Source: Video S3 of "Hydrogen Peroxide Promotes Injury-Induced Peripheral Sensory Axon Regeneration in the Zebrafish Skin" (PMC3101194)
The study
The authors injure the tail fin skin of living, anaesthetised zebrafish larvae, or cut single sensory axons with a laser, and film the peripheral axons of Rohon-Beard (RB) touch-sensing neurons. These neurons lie in the dorsal spinal cord, and their axons branch between the two cell layers of the larval skin. The study asks how skin injury and axon behaviour are related.

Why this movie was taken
It is the fin amputation case, to be compared with uninjured fins and with laser-cut axons in intact fins. The distal third of the caudal fin was cut off with a needle; no laser cut is mentioned. RB axons carry GFP, shown in white; the exact transgene is not stated for this movie. Frames are projections of confocal stacks (3 µm steps, 20x objective), taken every 30 min for 12 h, 78-90 h post-fertilization. It is a single view that opens with a title card. Red lines, labelled "Trajectories", are added tracings of axon tip positions over time. Scale not given.

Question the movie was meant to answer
How do the tips and branches of RB sensory axons behave in the caudal fin over the 12 h of filming after amputation?

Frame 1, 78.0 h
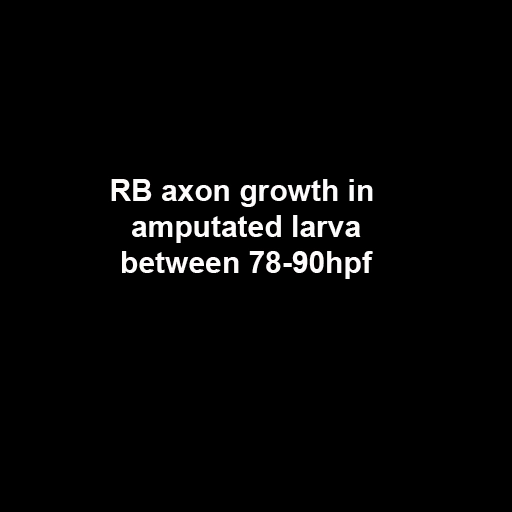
Rohon-Beard neurons give the young zebrafish larva its sense of touch. Their cell bodies sit in the dorsal spinal cord, and each sends a peripheral axon out to the skin, where it branches as free endings between the outer periderm and the basal keratinocytes. In the caudal fin fold these endings lie in a thin epithelium, so the axons and the skin cells around them share one environment. From other work, such arbors spread rapidly during the first days of development and then become much less dynamic, partly because neighbouring endings repel one another.

Amputating the distal third of the fin does two things at once: it severs any axons that reached the removed tissue, and it wounds the keratinocytes, which can release signals such as reactive oxygen species as they close the wound. The GFP-filled axons should show whether tips near the stump stay put, retract, or resume growth and branching. Comparison with laser-cut axons in intact fins is needed to separate the effect of skin damage from that of axon damage.

The state of the arbor cannot yet be judged, because this frame is only the title card, naming axon growth in an amputated larva at 78-90 hpf; no axon or wound edge is visible.

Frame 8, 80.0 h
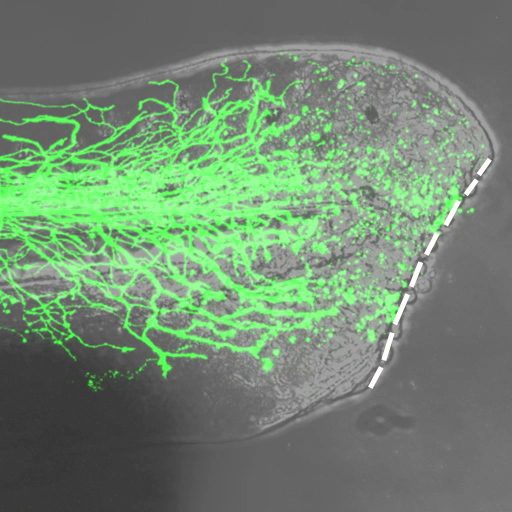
Rohon-Beard axons still fill the proximal fin, where continuous branches fan out from dense bundles along the body axis. Toward the dashed line, which presumably marks the amputation plane, much of their territory holds only GFP-positive beads and fragments, with clumps near the cut edge. The wound seems to have cost the stump much of its innervation, not just the endings in the removed tissue.

Such beading typically marks axon breakdown, as the cytoskeleton is dismantled and the membrane pinches into pieces. Known Wallerian degeneration destroys segments cut off from their cell body, so the needle may have stretched or broken axons well proximal to the cut; local dieback of still-connected axons is an alternative. Some beads could be debris already engulfed by skin cells or phagocytes.

Rounded, cell-like bodies along the edge suggest damaged epithelium. With this single first view of the fin, neither retraction nor regrowth can be judged; the surviving tips are the baseline.

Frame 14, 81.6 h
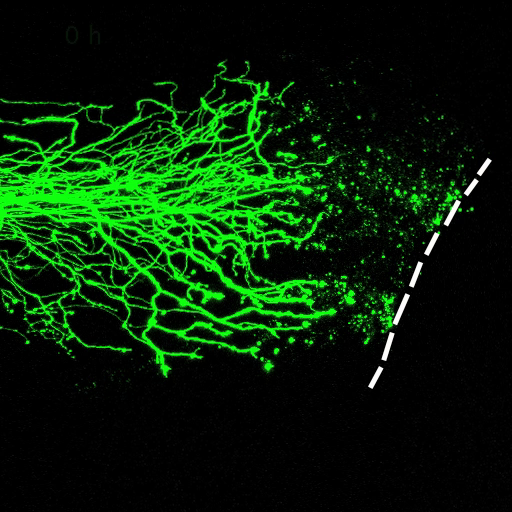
The arbor has not measurably changed. The frame's faint clock reads 0 h, so this is still the start of filming, about 78 h post-fertilization, and the earlier view is probably the same moment, not 80 h. The surviving branch ends and larger beads match between the two views. The apparent thinning of debris comes from the dimmer display without the tissue image, not from clearance by skin cells or phagocytes.

Individual Rohon-Beard axons are now resolved, ending along a ragged front well short of the wound. A denervated zone strewn with GFP-filled fragments separates them from the cut. Because fragmentation is already widespread, the axons there had probably been severed or damaged some time before imaging began.

Some surviving axons end in swellings, while one fine, tapered axon reaches past its neighbours into the debris. Swellings could be retraction bulbs or growth cones; only later movement can tell whether these tips regrow into the vacated skin.

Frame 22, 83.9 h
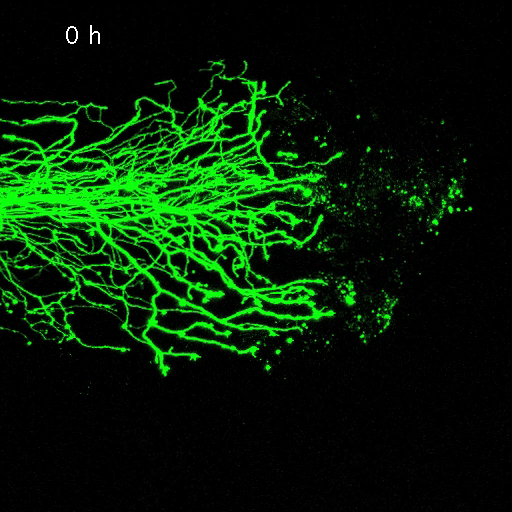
The fin skin is now losing axon debris while surviving Rohon-Beard axons make small first advances. The clock still reads 0 h, so this is probably one 30-min acquisition step, not two hours. Many fine GFP-filled fragments between the axon front and the wound have faded or vanished while the shafts stay bright, so general dimming is an unlikely cause. Remaining beads gather in compact clusters, especially near the ventral cut edge. This would fit uptake and degradation by cells: in other zebrafish work, epidermal cells engulf axon debris. Neither cell type is labelled here, and fragments may also disperse or leave the imaged depth.

The fine axon that led into the debris has pushed slightly farther and now ends in a small bright swelling, more like a growth cone than a retraction bulb. A few neighbouring branch ends also reach a little farther, while most of the front holds. One step cannot separate sustained regrowth from ordinary tip exploration.

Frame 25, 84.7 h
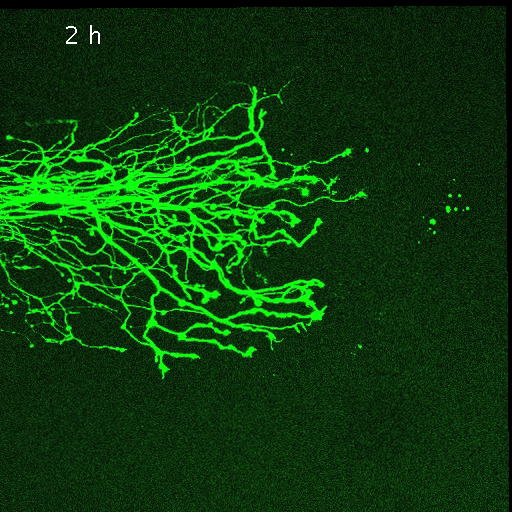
Selected Rohon-Beard axons are now growing into the vacated skin, while most of the arbor holds its ground. Over roughly 1.5 h (the clock reads 2 h, about 80 h post-fertilization), a thin axon near the fin midline has lengthened step by step, passing the earlier leader, which gained only a little. Both end in small expanded tips, and a neighbouring midline ending has sprouted short side processes. Steady extension behind a growth-cone-like tip favours regrowth over back-and-forth exploration, probably driven by actin protrusion and microtubule advance. The thick ventral endings barely move, so any growth-promoting signal from the wound is not yet mobilizing every tip equally.

Most debris faded before this frame, over the first 1.5 h of filming, leaving a few beads near the cut, consistent with clearance by skin cells or phagocytes. The abrupt loss of fine dorsal branches, while the thick shafts keep their positions, probably reflects a shift in imaged depth or display, since the background rose in the same step; it should not be read as retraction, and some of the last debris loss may share this cause.

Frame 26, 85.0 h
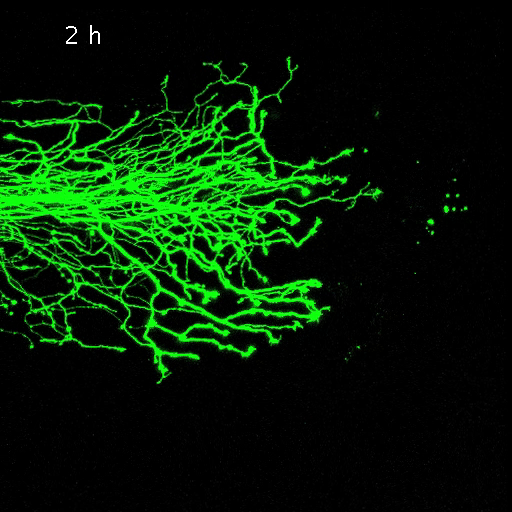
The regrowing midline axon has continued into the denervated skin and has also started to branch. Over what is probably one 30-min step (the clock still reads 2 h), its tip moved a little farther toward the wound and spread into several short processes, while a side branch formed just behind it. The neighbouring midline ending also lengthened, but the earlier leader stalled. Fresh advance and branching by the same axon strengthens the case for regrowth, with each tip apparently switching between extending and pausing. Most thick ventral endings stay in place, though a few put out short processes, probably actin-based probing.

The dorsal branches reappear along their former paths as the dense axon meshwork sharpens, which supports the earlier reading that they were out of imaged depth rather than retracted. The fine dorsal twigs now seen may therefore be recovered, not newly grown. The bead cluster near the cut persists, so debris clearance is incomplete or slow there.

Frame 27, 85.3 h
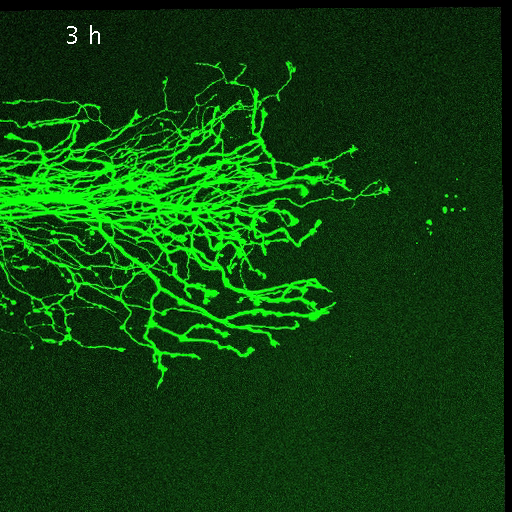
Regrowth is spreading from the midline axons to a few of the thick ventral endings. Over what is probably one 30-min step (the clock now reads 3 h, about 81 h post-fertilization), two ventral tips nearest the wound bear a fine, tapered process, one newly formed and the other extended from a short process it already had, while their neighbours hold still. This tempers the earlier view of ventral endings as immobile: some may simply start later, but one step could still be probing.

The leading midline axon advances again and its tip now forks, while the side process behind it has shortened. Such trial branches, some kept and some withdrawn, would suit a growth cone exploring skin with few competing endings. The neighbouring ending bends ventrally as it lengthens, and the earlier leader barely gains. Proximal shafts keep their paths, so change is concentrated at the tips.

Any faint ventral fragments are now hard to tell from the raised background, so their clearance cannot be judged here; the larger beads near the cut persist.

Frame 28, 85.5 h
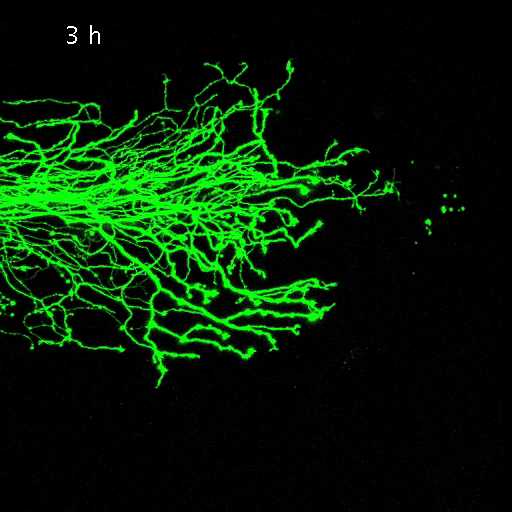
The midline axons are now investing more in branching than in advance. Over what is probably one 30-min step (the clock still reads 3 h), the leading axon's tip gains little ground, but the two arms of its fork have separated, one turning dorsally. The side process behind them, which had shortened, has regrown into a small spray of twigs. Fine filaments around the tip look like exploratory, probably actin-based protrusions, though the darker background also makes them easier to see. The earlier leader resumes after its long stall: its tip lengthens, and a dorsal side branch sprouts from its shaft or from a thicker ending that has grown along it. The neighbouring midline ending now stays put, so each axon seems to alternate between pausing and growing.

Of the two ventral tips that had put out processes, one has swung toward the wound with scarcely any net gain and the other is unchanged, so probing fits better than sustained growth so far. Most other endings hold.

The beads near the cut persist, and a few faint ventral fragments remain visible.

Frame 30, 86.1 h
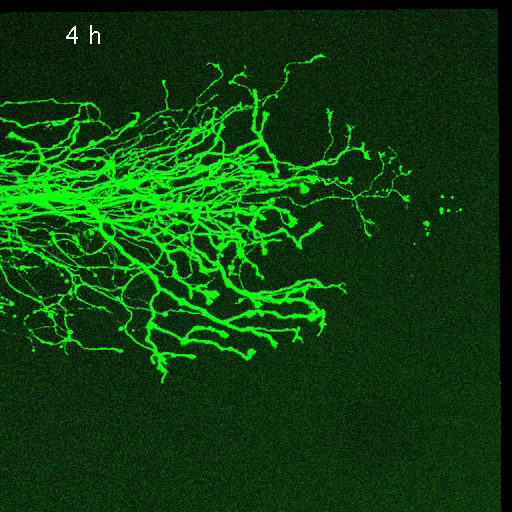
The leading midline axon is turning its trial branches into a small new arbor. Over probably two 30-min steps (the clock now reads 4 h, about 82 h post-fertilization), its tip advances modestly, while the twigs behind it become a ventral branch and a longer, forking dorsal branch. The arms diverge, which would suit the mutual repulsion known between zebrafish skin sensory axons [PMC2805760], though vacant skin alone could permit it. The earlier leader, now active again, lengthens its dorsal side branch and adds another, although its own tip makes little headway, while the neighbouring midline ending stalls.

Regrowth is not confined to the midline: a dorsal ending has turned toward the wound and extended in both steps, faster in the first. Ventrally, one thin process lengthens slightly, but another ending loses its wound-directed process and gains a ventral one, supporting probing there. Proximal shafts keep their routes.

Faint ventral fragments can no longer be followed once background noise rises; the larger beads persist.

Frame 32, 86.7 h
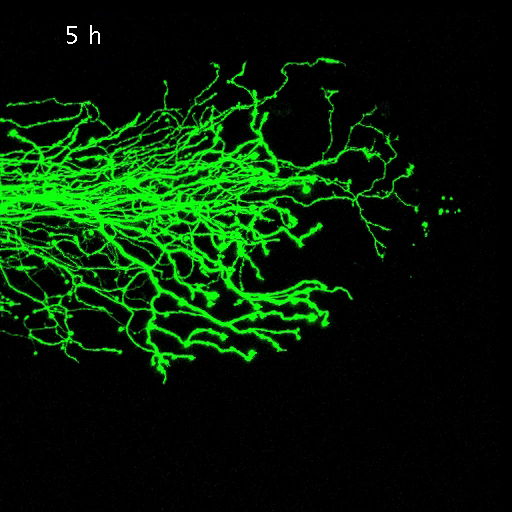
The midline axons are filling the vacated skin by elongating and branching their new twigs. Over probably two 30-min steps (the clock reads 5 h, about 83 h post-fertilization), the leading axon's ventral branch grows in both steps and then carries a fresh side twig, while its wound-directed tip gains less. By now that tip has closed about three quarters of the gap to the cut that it faced when filming began. The earlier leader extends both dorsal side branches, and one now forks widely.

One of those forks has grown up to the leading axon's dorsal branch, and the two meet or overlap. This weakens the earlier suggestion that repulsion keeps these arms apart, although repulsion may need contact first, and the fin's two skin sheets are superimposed here, so they may not touch. Retraction in later steps would favour repulsion.

The dorsal ending keeps advancing behind a tapered tip. Ventrally, one thin process lengthens and curves away from the midline, but the recently gained ventral process on another ending has withdrawn, again suggesting probing. The neighbouring midline ending makes no headway, and the beads near the cut persist.

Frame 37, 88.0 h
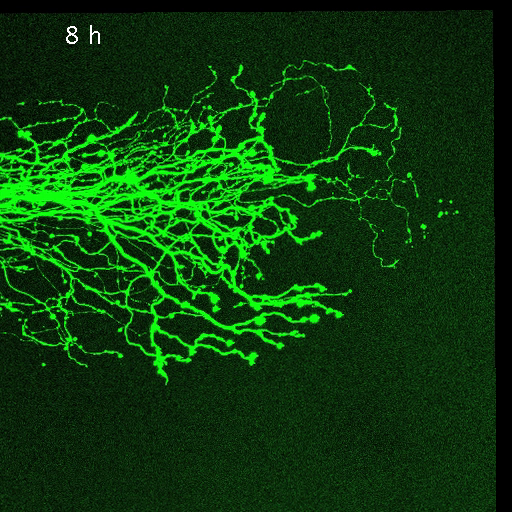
The midline axons keep growing, but mainly sideways through the vacated skin rather than toward the wound. Over about 2.5 h (the clock reads 8 h, about 86 h post-fertilization), the leading axon's farthest tips gain little distance on the wound, nearly all of it early in the interval. One wound-directed process now bends ventrally, while the ventral branch lengthens and then hooks distally. The earlier leader's long dorsal side branch even curves back toward the body, reaching the dorsal ending's shaft. So attraction to the wound alone cannot explain these paths; the tips are probably exploring permissive skin, perhaps deflected by conditions near the cut.

The two dorsal branches that had met remain overlapping, and the leading axon's branch extends past the crossing. The dorsal ending has slowed, yet a fine process now nearly bridges it to another of the earlier leader's branches. Lasting contact-triggered retraction is not evident, though separate skin sheets could allow crossing.

The neighbouring midline ending, long stalled, appears to sprout twigs, though overlap makes their origin uncertain. Thick ventral endings mostly hold, and beads persist.

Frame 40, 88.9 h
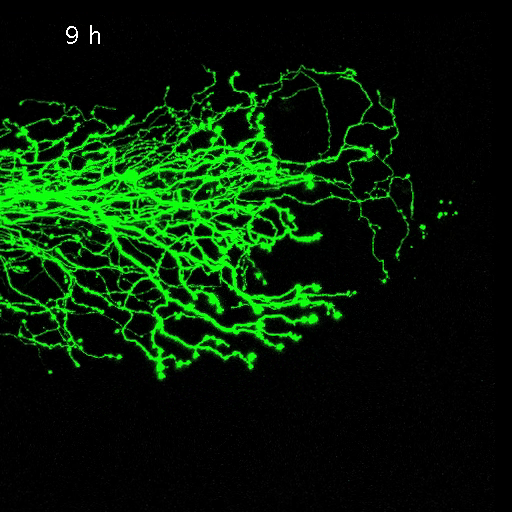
The regrowing axons are now mostly rearranging and filling in skin they have already reached, with almost no further advance on the wound. Over probably three 30-min steps (the clock reads 9 h, about 87 h post-fertilization), the leading axon's ventral branch loses its distal hook and turns ventrally again, gaining length in the first two steps and then pausing. Its wound-directed process also lengthens ventrally and bends slightly back toward the body, while a neighbouring twig grows down close beside it. This supports exploratory steering within permissive skin, probably by actin-based growth cones, over steady homing to the wound.

Dorsally, the gap between the dorsal ending and a midline branch has closed, so they form a continuous-looking arch, and a twig from the neighbouring midline ending now joins, or crosses onto, the earlier leader's processes. Such apparent meetings still bring no obvious retraction, although fusion and same-layer contact cannot be established in this projection.

Ventrally, one thick ending withdraws its fine process, and most others hold, so they still probe rather than regrow. The larger beads near the cut persist, suggesting slow clearance there.

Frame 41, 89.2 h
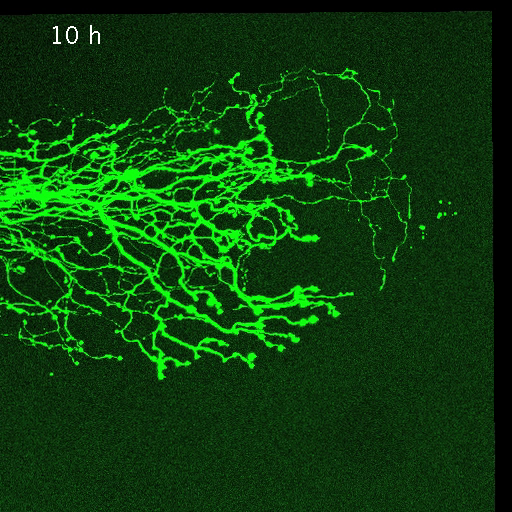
The regrown arbor is close to steady, with its tips making only small adjustments at the edge of skin they already occupy. Over probably one 30-min step (the clock reads 10 h, about 88 h post-fertilization), the leading midline axon's ventral branch resumes a short ventral advance after its pause. Its wound-directed process barely changes. Dorsally, a fine twig now links, or crosses onto, the outer arch of midline branches, another apparent meeting without clear withdrawal, though the projection cannot show whether the axons touch. Such slow, local growth suggests the distal axons have largely stopped advancing on the wound, perhaps because a growth-promoting signal has faded or the skin near the cut is less permissive.

The thick ventral endings hold. The fine dorsal meshwork thins abruptly along the body, probably from a shift in imaged depth rather than retraction. The beads near the cut persist.

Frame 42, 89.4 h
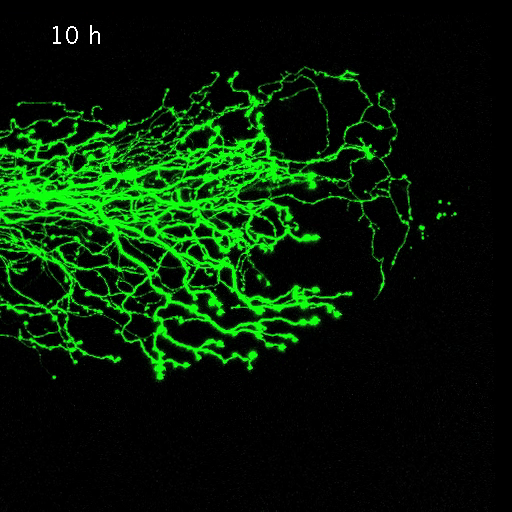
The regrown midline axons are still making small adjustments rather than reaching nearer the wound. Over probably one 30-min step (the clock still reads 10 h), the leading axon's ventral branch advances again, its fine, tapered tip now curving slightly back toward the body. The wound-directed process lengthens only a little in the same ventral direction, and the twig growing down beside it now meets or overlaps it, closing a loop at the distal edge. Behind them, one short twig between the midline branches is gone, while others remain in altered positions.

The fine dorsal twig that had just reached the outer arch has pulled back from it. This is the clearest withdrawal after an apparent meeting so far, and could be contact repulsion, but ordinary trial and pruning would look the same, and the new distal loop shows that meetings do not always end this way.

The slender ending with a swollen tip, in the gap above the thick ventral endings, is visible again after one dim frame. The thick endings hold, and the beads persist. The dorsal meshwork returns along its former paths, supporting the earlier view that it had not retracted.

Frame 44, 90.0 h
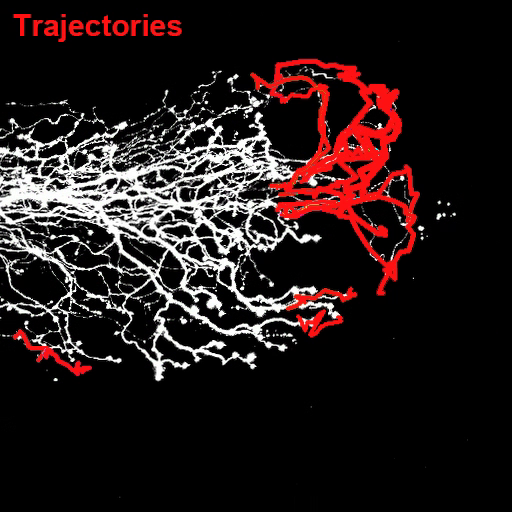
The regrown axons end filming as a patch of explored skin near the fin midline, and most of the arbor has stayed put. By 11 h (about 89 h post-fertilization), the leading axon's wound-directed process has come alongside the ventral branch, meeting or nearly meeting it, while the ventral branch's own tip makes no further gain.

Nearby, one previously continuous ventral ending has broken into a row of beads within a single step. This looks like local axon degeneration, perhaps delayed injury or terminal pruning, though it is seen at only one time point, because the traced picture reuses that last image. It qualifies the impression that the ventral endings simply held.

The added tip tracings summarise the growth: midline paths first run distally, then fan dorsally and ventrally, jagged where tips probed and reversed, while two ventral paths are short. The leading axon closed roughly three quarters of its gap to the cut, nearly all in the first 6 h, and then stopped short. Early growth toward the cut followed by turning could reflect a fading attraction or simple spread into empty skin that ends at an unfavourable margin. A path far proximally marks tip movement away from the cut; a slender ending there has crept slowly all along. Separating skin injury from axon injury still needs the laser-cut comparison.

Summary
Rohon-Beard neurons sense touch through free axon endings that branch within the thin skin of the fin. When filming began (clock 0 h, about 78 h post-fertilization), the stump near the cut held GFP-filled beads and fragments, and the surviving endings stopped well short of the wound. Axons there had probably broken earlier. About 85% of the debris signal was lost within 1.5 h, consistent with clearance by skin cells, which engulf axon debris in larval zebrafish [PMC10110399]; a bead cluster near the cut persisted throughout.

From about 0.5-2 h, a thin midline axon extended behind a growth-cone-like tip and overtook an earlier leader. By 3-5 h it was forking, the earlier leader resumed growth and sprouted long dorsal branches, and a dorsal ending joined them. The leading axon closed about three quarters of its gap to the cut by 5.5 h, then stopped advancing at about 6 h. By 8-9 h growth ran mainly dorsally and ventrally. From 9-11 h, tips mostly made small gains and losses. Proximal shafts largely kept their routes, and most thick ventral endings probed without lasting growth. Wound signals, vacant skin or axon injury could each have permitted this regrowth.

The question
After amputation, a minority of axon tips grow and branch extensively in the distal stump, while most endings stay in place, probe briefly or withdraw fine processes. The 2 h, 3 h and 9 h frames show midline tips advancing, forking, then spreading sideways. The final tracings show long, jagged paths there, first distal and then fanning out, two short ventral paths and one far proximally.

The movie answers the descriptive question clearly for the traced distal tips, but only partly for the crowded proximal arbor, where overlap and shifts in imaged depth hide branches. Alone, it cannot show whether skin damage or axon damage caused the growth. In the study's uninjured fin most traced tips move only short distances, and in its laser-cut axon in an intact fin the tips stay near the cut after the debris clears. That contrast favours a contribution from skin injury, although it rests on one example of each.

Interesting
1. The midline axons grow toward the cut for about 6 h, then stop short of it and turn sideways or back. Skin near the wound may be less permissive, or a growth signal may fade. The turning is clear; the cause is a guess. Entering vacated skin at all is notable, because trigeminal skin axons laser-cut at 78 h mostly avoid their former territory [PMC2805760]. Imaging axons with labelled keratinocytes and a hydrogen peroxide sensor, then altering peroxide locally, would test it.

2. Most regrowing branches that meet or overlap show no obvious retraction, but one dorsal twig reached another branch at 10 h and had pulled back a step later. Repulsion between endings may be weakened after injury, or the branches may lie in the fin's two separate skin sheets. Confidence in true contact is low. Two-colour labelling of single neurons, with finer optical sections and faster imaging, would separate these possibilities.

3. One ventral ending becomes a row of beads at 11 h, the last time point, beside intact neighbours. This suggests delayed local degeneration or pruning, with moderate confidence; phototoxicity is possible. Longer filming, calcium imaging, lower light doses and axon-protective Wld^S expression would help distinguish the causes.

